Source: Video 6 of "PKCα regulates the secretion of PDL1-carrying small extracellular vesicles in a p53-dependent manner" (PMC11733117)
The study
The authors work with human non-small cell lung cancer cell lines and film how small extracellular vesicles carrying the immune checkpoint protein PD-L1 are released. They test what calcium signalling and the kinase PKCα do in this release.

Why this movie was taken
It is the control (no calcium chelator) condition in a set of three calcium recordings; the other two use cells pretreated with EGTA or BAPTA-AM. H1299 cells express the calcium indicator GCaMP6s (shown in greyscale, brighter when calcium rises). Cells on coverslips in an imaging chamber are stimulated with extracellular ATP (the methods give 100 µM Mg-ATP in Ringer buffer, by superfusion). The moment of ATP addition in this clip is not stated. Live-cell fluorescence microscopy at room temperature, 60× or 100× objective; single panel. The printed clock runs from 00:00 to 10:00, read as minutes:seconds, which fits the stated 50× playback speed; 121 frames, so about 5 s apart. No scale bar is visible.

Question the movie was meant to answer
Does intracellular calcium change in these cells during the recording with ATP stimulation and, if so, when, in which cells and for how long?

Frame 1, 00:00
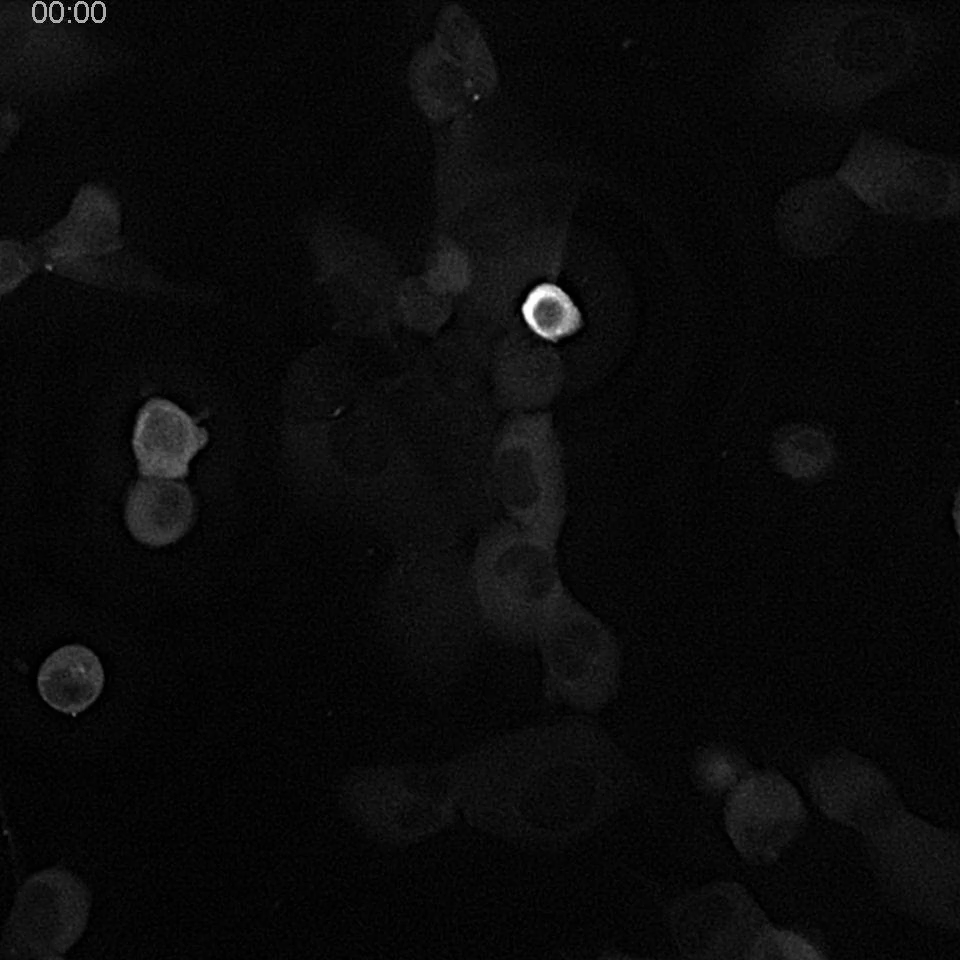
These H1299 lung cancer cells are at or near resting calcium, with pumps keeping cytosolic calcium around 100 nM against far higher levels in the ER and the medium. In many epithelial and tumour cells, extracellular ATP activates Gq-coupled P2Y receptors. Phospholipase C then makes IP3, which opens ER calcium channels, and diacylglycerol; store-operated entry, or ATP-gated P2X channels, can add calcium from outside. Calcium together with diacylglycerol recruits PKCα to the plasma membrane, the step the authors connect to release of PD-L1 vesicles. With no chelator here, both the stores and entry remain available, so this recording shows the intact response.

GCaMP6s is dim in most of the spread cells, including the chain of cells in the centre, and their nuclei look darker than the cytoplasm, as expected for a sensor largely kept out of the nucleus. Several rounded cells, such as the touching pair and the lone sphere below them, are moderately brighter, probably because they are thicker or express more sensor. One small, compact cell is already intensely bright around a darker nucleus. It may be stressed with raised calcium, or simply packed with indicator; a single frame cannot separate these. Each cell is therefore best judged against its own baseline, and no ATP response can be identified yet.

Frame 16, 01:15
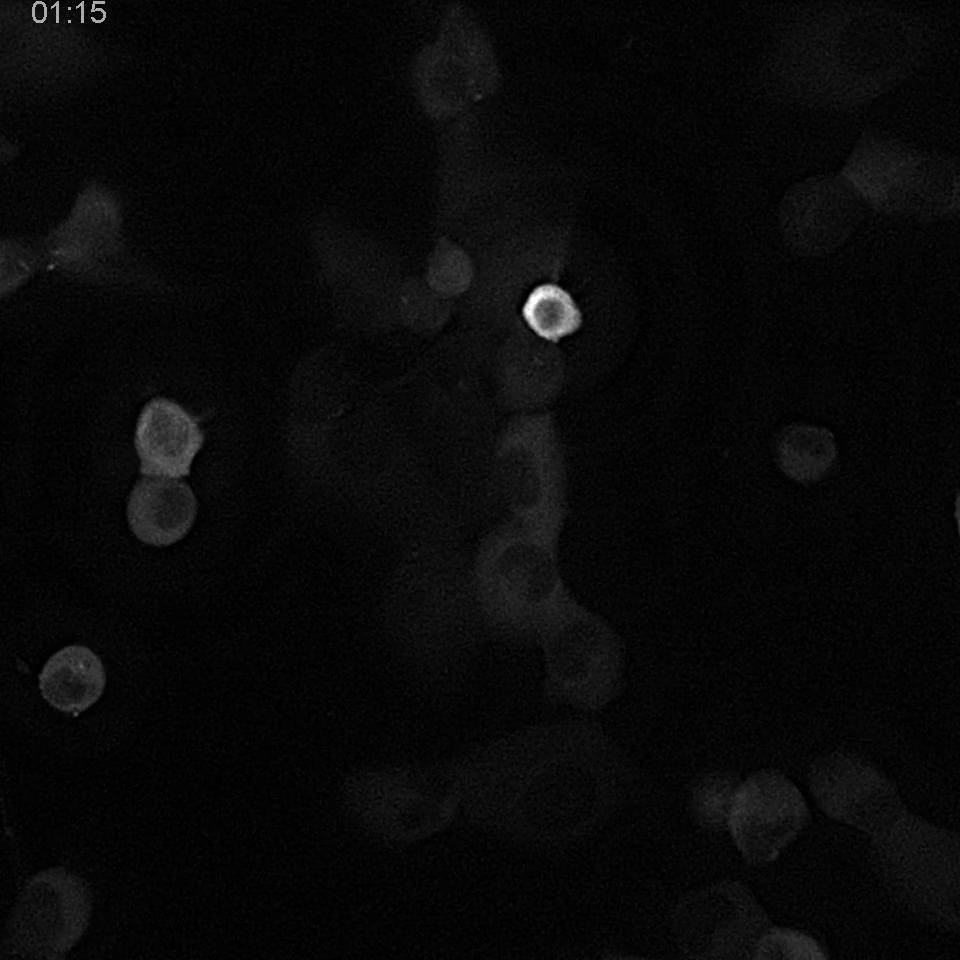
The H1299 cells stay at their resting calcium level through this first 75 seconds. GCaMP6s neither jumps nor spreads as a wave through the central chain, and the rounded cells hold close to their own starting levels. The slight overall dimming is too uniform to read as falling calcium, and bleaching or focus drift could explain it. P2Y-driven store release usually begins within seconds of ATP reaching a cell, so ATP has probably not arrived yet, though unresponsive cells or a brief event between the views cannot be excluded.

The compact bright cell remains steadily bright, which argues against a short calcium spike caught at its peak. Sustained high calcium or heavy indicator loading both still fit. The upper cell of the touching pair loses most of its small side bulge, probably a bleb pulled back by cortical actomyosin, with no accompanying calcium rise. This stretch therefore serves as a provisional baseline.

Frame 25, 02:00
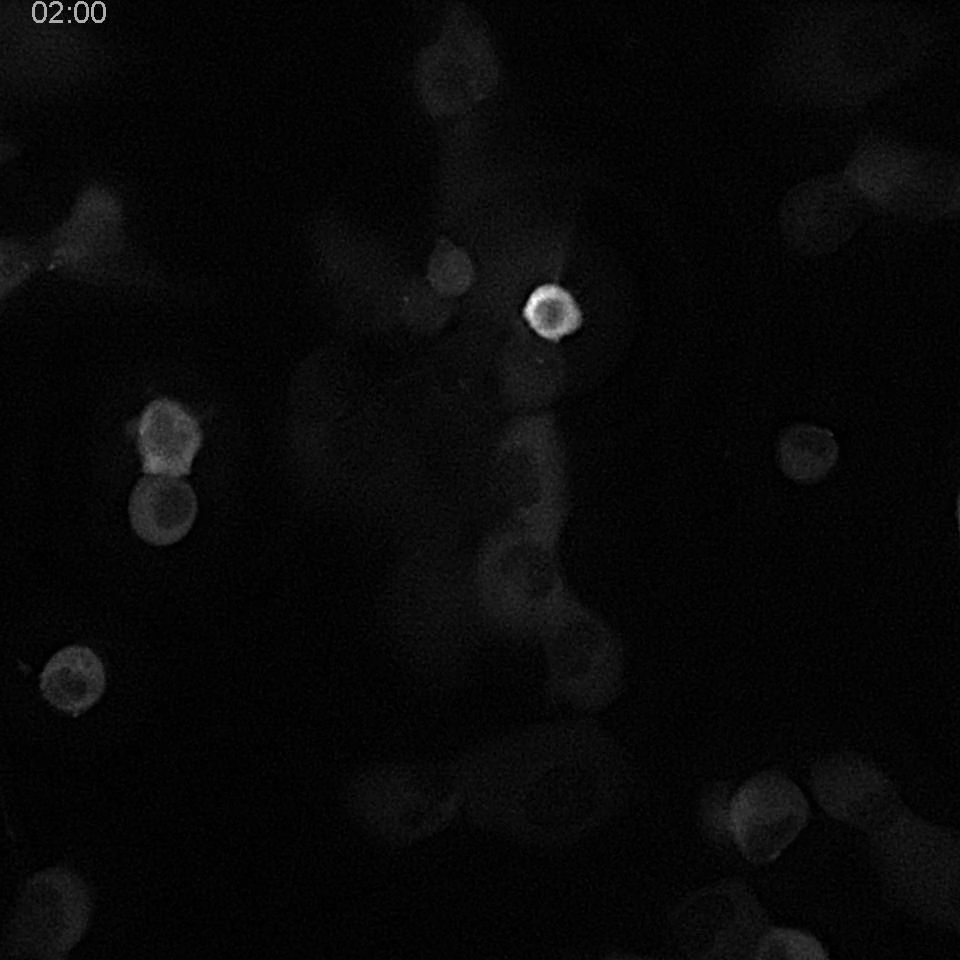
The H1299 cells are still at resting calcium at two minutes. GCaMP6s stays near each cell's own baseline in the central chain, the rounded cells and the spread cells alike, with no transient in between. ATP-evoked calcium rises in other epithelial cells typically last tens of seconds, and GCaMP6s itself decays slowly, so a missed field-wide response is unlikely here. Delayed ATP arrival remains the simplest explanation, but cells lacking functional P2Y receptors would look the same.

The compact bright cell has now held its high signal for two minutes without oscillating, which still does not separate heavy sensor loading from lasting calcium overload. The upper cell of the touching pair puts out a small, faint bulge on its outer side, probably another bleb pushed out by cortical pressure. Its GCaMP6s signal does not rise as this happens, so its surface activity continues without a detectable cell-wide calcium signal.

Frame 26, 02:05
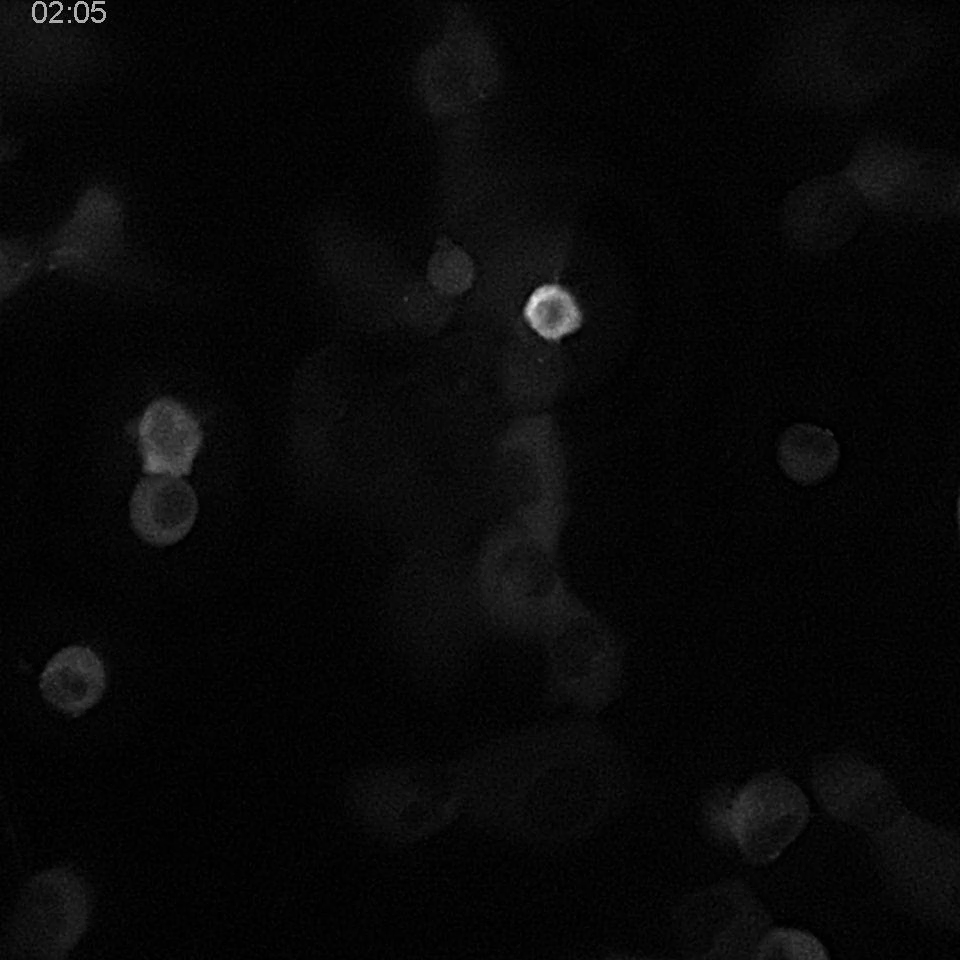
The H1299 cells remain at resting calcium over these five seconds. GCaMP6s does not jump in the central chain, the spread cells or the rounded cells, and no wave starts at any edge of the field. If ATP has just reached them, P2Y signalling has not yet driven detectable release from the ER. IP3 production and the sensor's own rise time can delay a visible response by several seconds, so this one interval cannot tell late arrival from lack of response.

Several rounded cells look slightly different inside: the darker nucleus shrinks in the lone sphere below the touching pair and is harder to make out in the isolated cell across the field. A small focus shift would explain this better than calcium entering the nuclei, because cell-wide brightness does not rise with it. Adding solution could cause such a shift, but that is a guess. The compact bright cell keeps its high signal.

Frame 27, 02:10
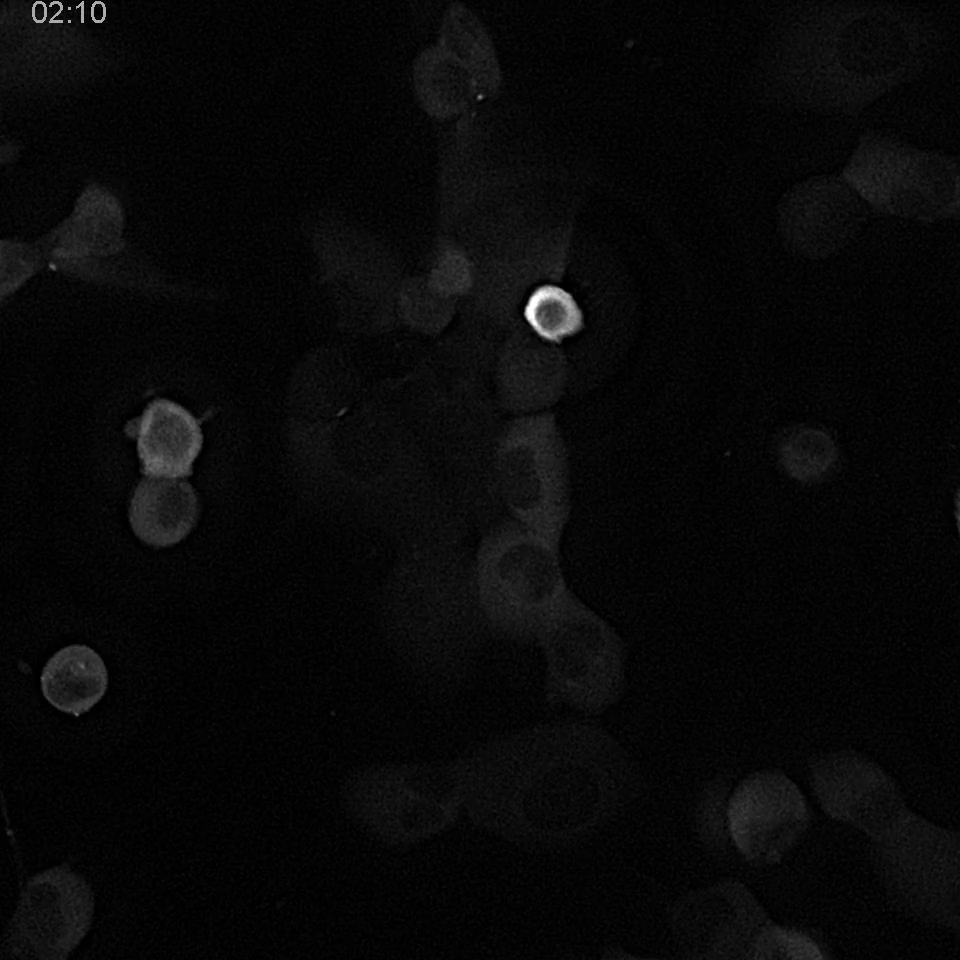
The H1299 cells still show no ATP-type calcium response. GCaMP6s does not rise in the central chain, the spread cells or most rounded cells, so there is no sign yet of coordinated store release or of a wave passing between neighbours. A sudden focus change dominates this interval: cell edges and nuclei sharpen in the chain while the isolated rounded cell blurs, and what looked like one cell at the top resolves into two. This strengthens the earlier focus explanation. Adding ATP solution could have caused it, but stress on the chamber or refocusing would do the same.

The compact cell has a brighter cytoplasmic ring around a clearer nucleus, but a sharper section through a sensor-rich cell could produce this without more calcium. The upper cell of the touching pair now shows a distinct side bleb and a thin process opposite it. These may simply have come into focus, so the earlier, fainter bulge changes are weaker evidence for active blebbing than I suggested.

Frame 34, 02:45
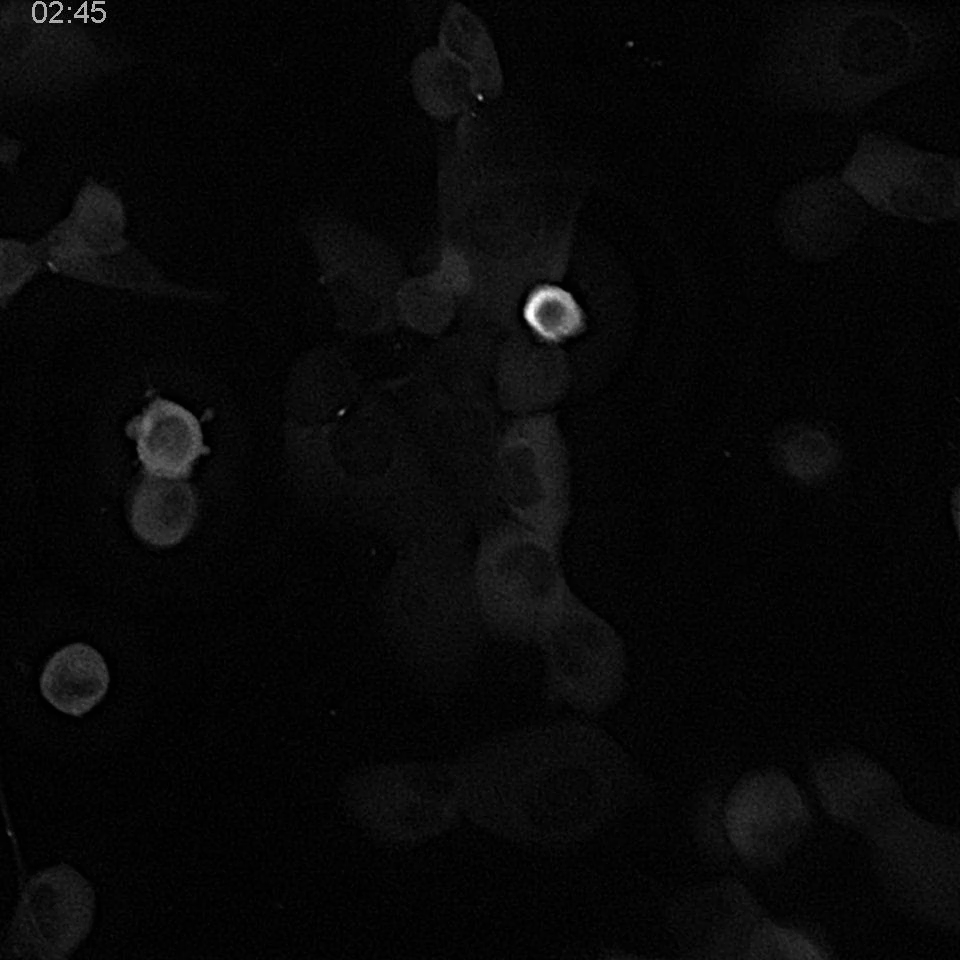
The H1299 cells stay at resting calcium for another 35 seconds. GCaMP6s does not rise in the central chain, the spread cells or the rounded cells, and no transient passes between neighbours. If the focus jump at 02:10 had marked ATP reaching the cells, P2Y-driven store release should probably have shown by now, so that guess is weaker. Late arrival or poor receptor coupling both remain possible. The faint nuclei of flat cells are clearer while the taller rounded cells dim slightly, which fits a focal plane nearer the coverslip rather than falling calcium.

The upper cell of the touching pair carries several small knobs. Most appear with the refocusing, but one low on the side facing the central chain emerges only from about 02:40, when focus is fairly steady. This is probably a new bleb or short protrusion, again without a cell-wide GCaMP6s rise, though a brief local calcium signal could be missed. The compact cell remains steadily bright, with no oscillation.

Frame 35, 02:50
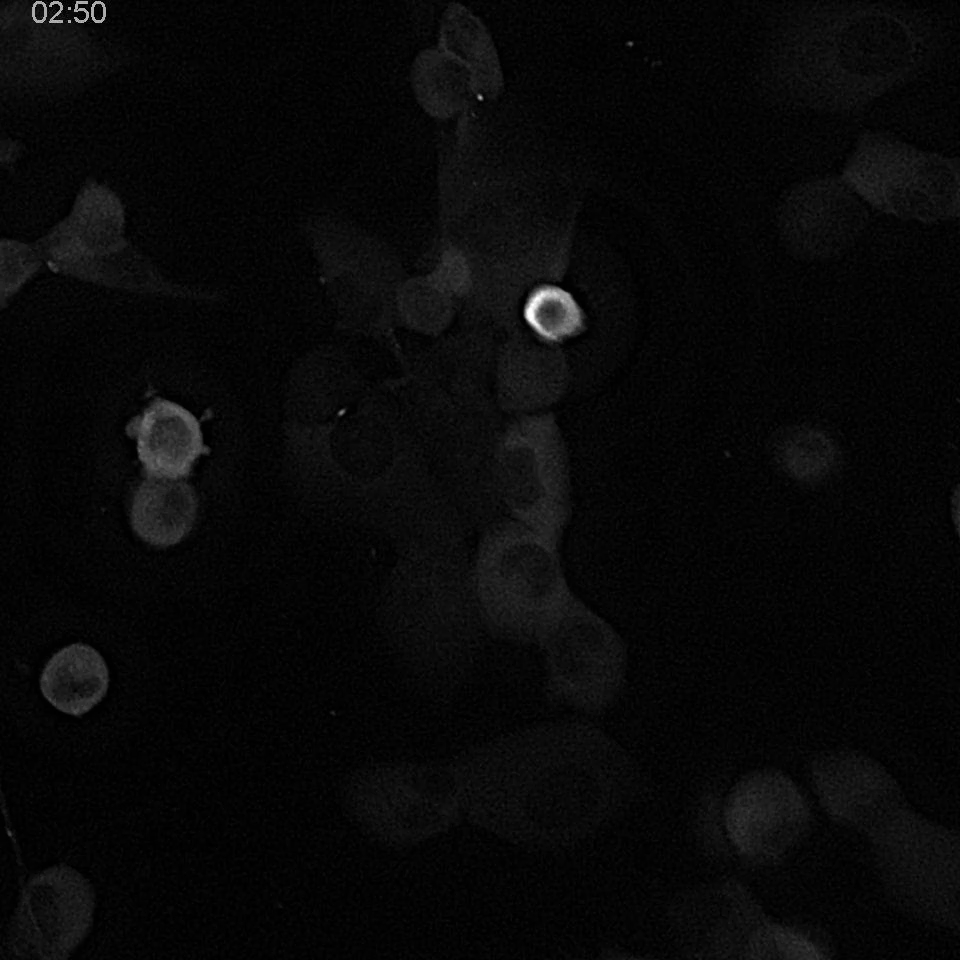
The H1299 cells remain at resting calcium over these five seconds. GCaMP6s holds near baseline in the central chain, its spread neighbours and the rounded cells, and no cell leads a rise that others then follow. Nothing yet shows P2Y-driven release from the ER, so ATP arrival still cannot be placed, and this interval simply extends the pre-response baseline.

The flat cell beside the chain shows a clearer dark nucleus, and a thin kinked process between its neighbours becomes more visible. Both are probably thin, coverslip-level structures entering a slightly lower focal plane. Real growth of the process is possible, but its appearance alongside the sharper nucleus makes that less likely.

The upper cell of the touching pair keeps its knobs, including the recent one low on the side facing the chain, so that protrusion has persisted rather than flickered, without a cell-wide calcium rise. The compact cell stays bright.

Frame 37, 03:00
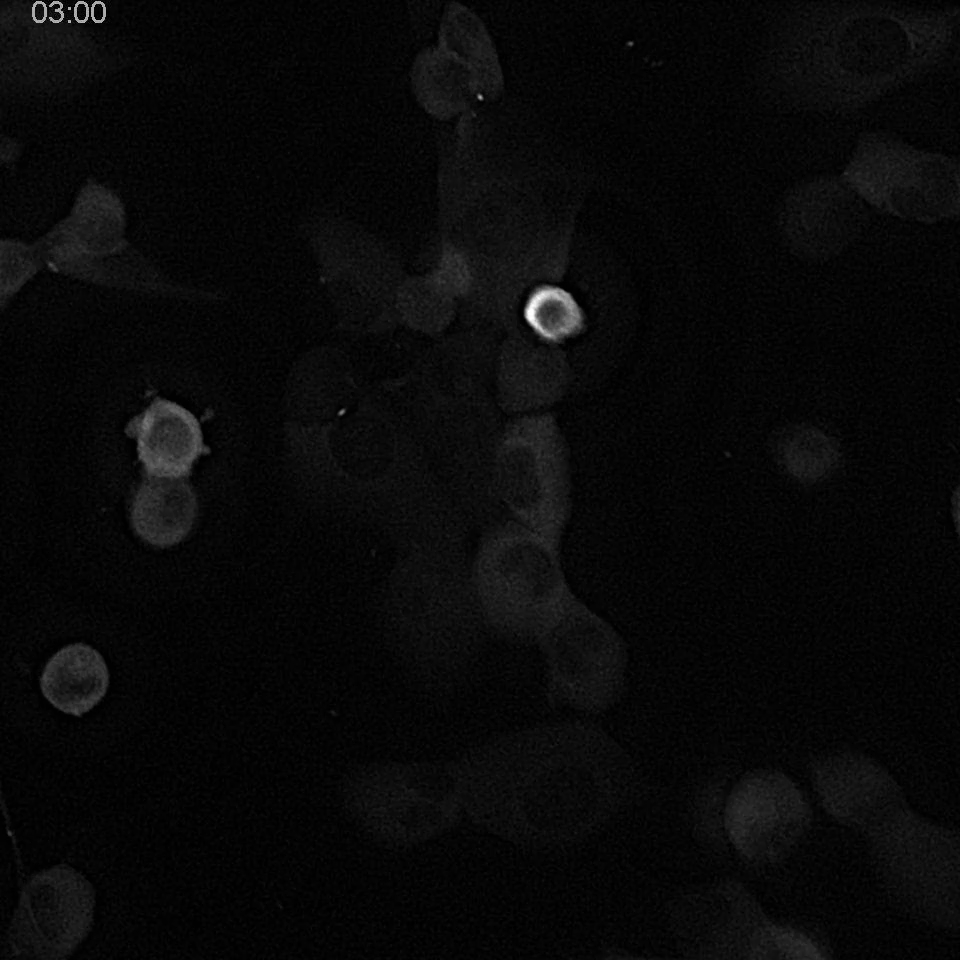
The H1299 cells are still at resting calcium at three minutes. GCaMP6s holds at each cell's own baseline in the central chain, the spread cells and the rounded cells, and no cell starts a rise that its neighbours pick up. Pumps are evidently keeping pace with leak into the cytosol, with no sign of P2Y-driven store release, so ATP arrival still cannot be placed.

The thin kinked process between the flat cells loses its upper segment within five seconds and stays that way, leaving only a short faint piece. Because the adjacent flat cell's nuclear outline softens at the same time, the process has more likely slipped out of the focal plane than retracted, which weakens the case for real growth earlier. A quick recoil of a tensed fibre remains possible.

The upper cell of the touching pair keeps its knobs, and the compact bright cell stays steady.

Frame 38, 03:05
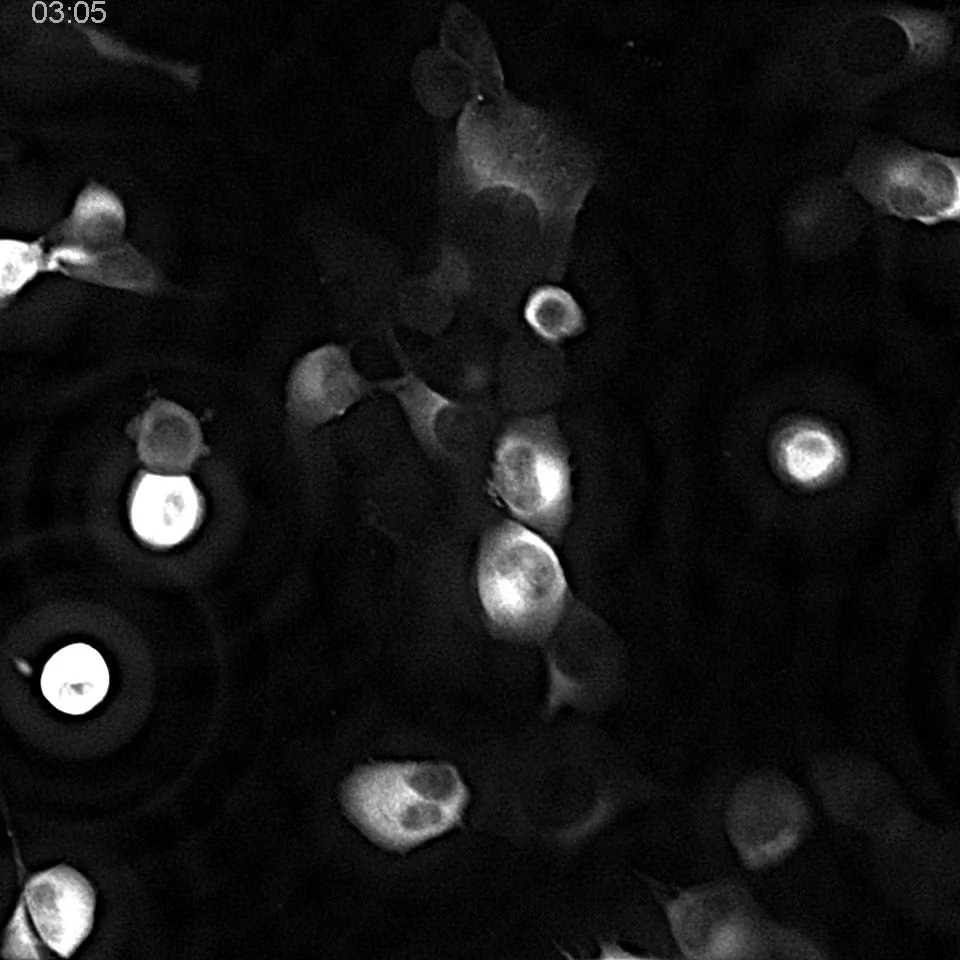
The H1299 cells now raise cytosolic calcium, in many cells at once. Within five seconds GCaMP6s climbs steeply in the lone sphere, the lower cell of the touching pair, the isolated rounded cell, the two brightest chain cells and several spread cells. Because separated cells respond together, ATP arriving through the bath is more likely than a wave between neighbours. P2Y-driven ER release and P2X or store-operated entry could both contribute. Cells pretreated with EGTA show no such rise in the companion recording, so extracellular calcium seems to be needed, either to enter or to keep the stores filled.

The response is uneven. The upper cell of the touching pair stays near baseline against its bright partner, as do the top pair and the rounded cell capping the chain, so receptor levels or latency probably differ. In the large flat cell only the upper part is raised, four- to fivefold, and the signal ends in a sharp front beside the nucleus, as expected of a travelling calcium wave inside the cell. The compact cell gains nothing, so a general exposure change is unlikely.

The kinked process now lights up with a responding cell, so it had not retracted.

